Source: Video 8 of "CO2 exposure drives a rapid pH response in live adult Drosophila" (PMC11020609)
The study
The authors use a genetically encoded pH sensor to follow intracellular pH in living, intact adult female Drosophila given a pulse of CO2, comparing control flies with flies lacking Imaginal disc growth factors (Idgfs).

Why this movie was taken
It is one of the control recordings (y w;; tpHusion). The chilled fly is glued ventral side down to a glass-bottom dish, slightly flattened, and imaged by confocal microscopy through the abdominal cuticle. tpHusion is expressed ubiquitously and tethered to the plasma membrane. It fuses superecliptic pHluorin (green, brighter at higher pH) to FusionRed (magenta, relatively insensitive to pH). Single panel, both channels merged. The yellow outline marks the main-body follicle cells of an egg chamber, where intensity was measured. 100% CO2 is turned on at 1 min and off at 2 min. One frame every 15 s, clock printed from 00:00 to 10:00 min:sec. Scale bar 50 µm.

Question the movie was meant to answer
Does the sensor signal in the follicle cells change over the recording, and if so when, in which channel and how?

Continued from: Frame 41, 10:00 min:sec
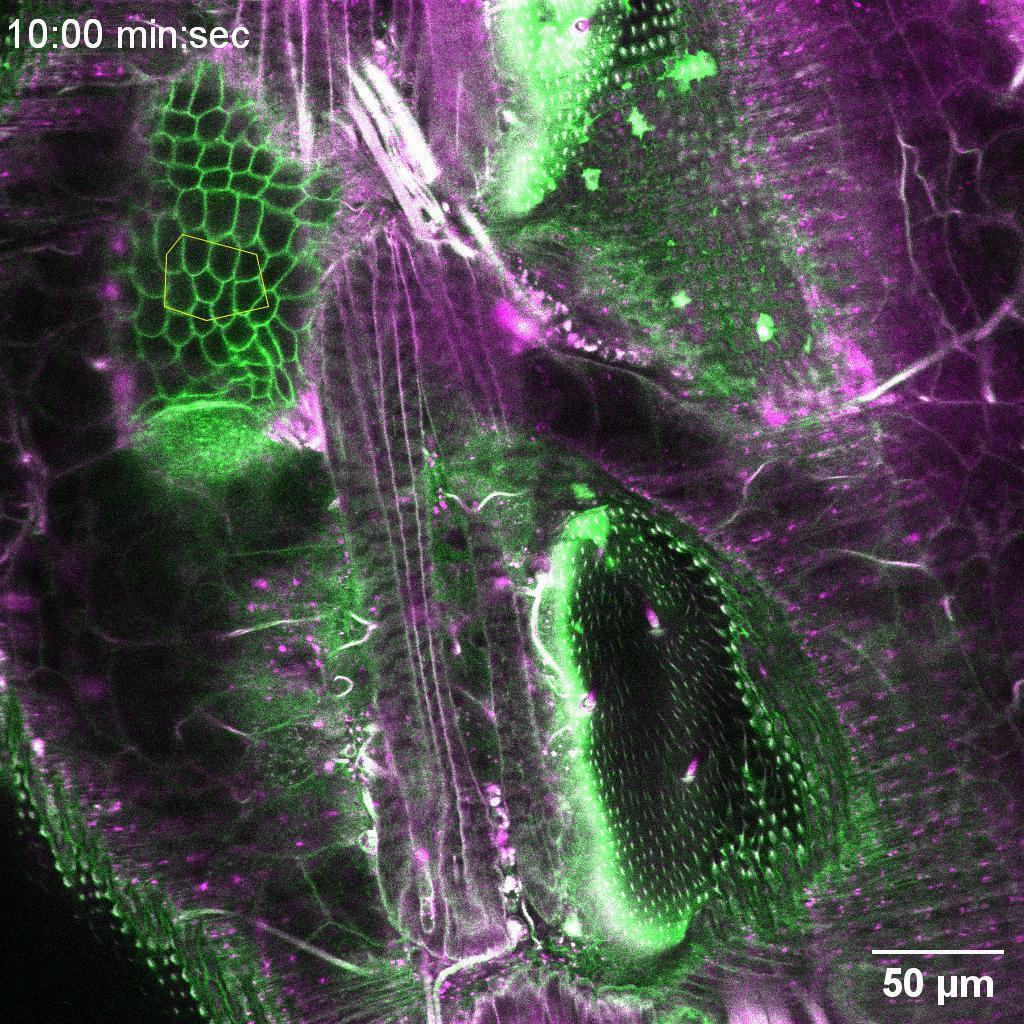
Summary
The follicle cells acidified when CO2 outpaced their pH control, then recovered over several minutes once the gas was removed. CO2 probably reached them through tracheae and hemolymph and hydrated to protons and bicarbonate; protons quench pHluorin but largely spare FusionRed. Before CO2 their membranes were pHluorin-dominated while internal movement deformed the egg chamber. Stationary tissue around the chamber was already losing pHluorin signal during the 01:00 frame. By 01:15 pHluorin in the outlined cells was about half its 00:45 level, and around 01:45–02:00 a quarter or less of its pre-CO2 level, while the chamber was quieter. Recovery appeared by 02:30, after CO2 stopped, and pHluorin dominated again by 03:15–03:30, presumably as CO2 left and protons recombined with bicarbonate, perhaps helped by acid export. That was only partial: pHluorin regained its starting level in follicle cells and stationary body wall at about 07:00–07:30, then changed little in the body wall. From 03:30–04:15 strong squeezing and sliding returned, probably driven partly by ovarian sheath muscle, and the epithelium recovered its shape after each deformation.

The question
Yes. The follicle cells' pHluorin signal drops during CO2 and returns afterward. It has fallen by 01:15, is lowest around 01:45–02:00, rises by 02:30, dominates again by 03:15–03:30 and reaches its starting level at about 07:00–07:30. FusionRed changes far less, so the membranes shift toward it (00:00 versus 01:45), then back. Resolved cell borders, and cuticular hairs that stay bright as pHluorin falls, argue against simple defocus or lamp change. Two other control flies measured from the same study show the same fast fall and slow rise, still climbing several minutes after CO2. The movie answers timing, channel and direction clearly, but absolute pH only partly: the merge is uncalibrated, the cells move, and at 04:45 they leave the plane. As a control alone, it says nothing about Idgfs.

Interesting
1. Follicle-cell pHluorin ends above its 00:00 level, about 10% above the brightest pre-CO2 frame, with FusionRed similar. This could be alkaline overshoot or recovery from initial chilling, but a different depth or different cells could mimic it. Body-wall pHluorin only regains its starting level; its larger share comes from fading FusionRed, probably bleaching, and two other control flies return to about their starting pHluorin without overshoot. Confidence is low. Test with calibrated ratios in z-stacks and a no-CO2 recording.

2. Egg-chamber movement quiets from about 01:15–01:30 and returns over 03:30–04:15. Three other controls and one Idgf-null fly also become stillest around 01:45–02:15, so the pause is probably a CO2 effect and does not require Idgfs. Ovarian rhythms are myogenic, and no glutamate receptors were detected on the ovary's outer sheath [PMC1526757], so acid or CO2 may act on the muscle itself, while loss of nerve-driven body-wall or gut movement could add to it. Confidence is high for the pause, low for the cause. Test with faster imaging, nitrogen controls and muscle calcium reporters.

3. Follicle cells are flattened or stretched into strips, then regain polygonal shapes within 15–30 s, suggesting an elastic epithelium with stable junctions. Confidence is moderate; tilt and plane changes contribute, and individual cells were not tracked. Test with fast volumetric tracking of labelled junctions, with and without sheath contraction.

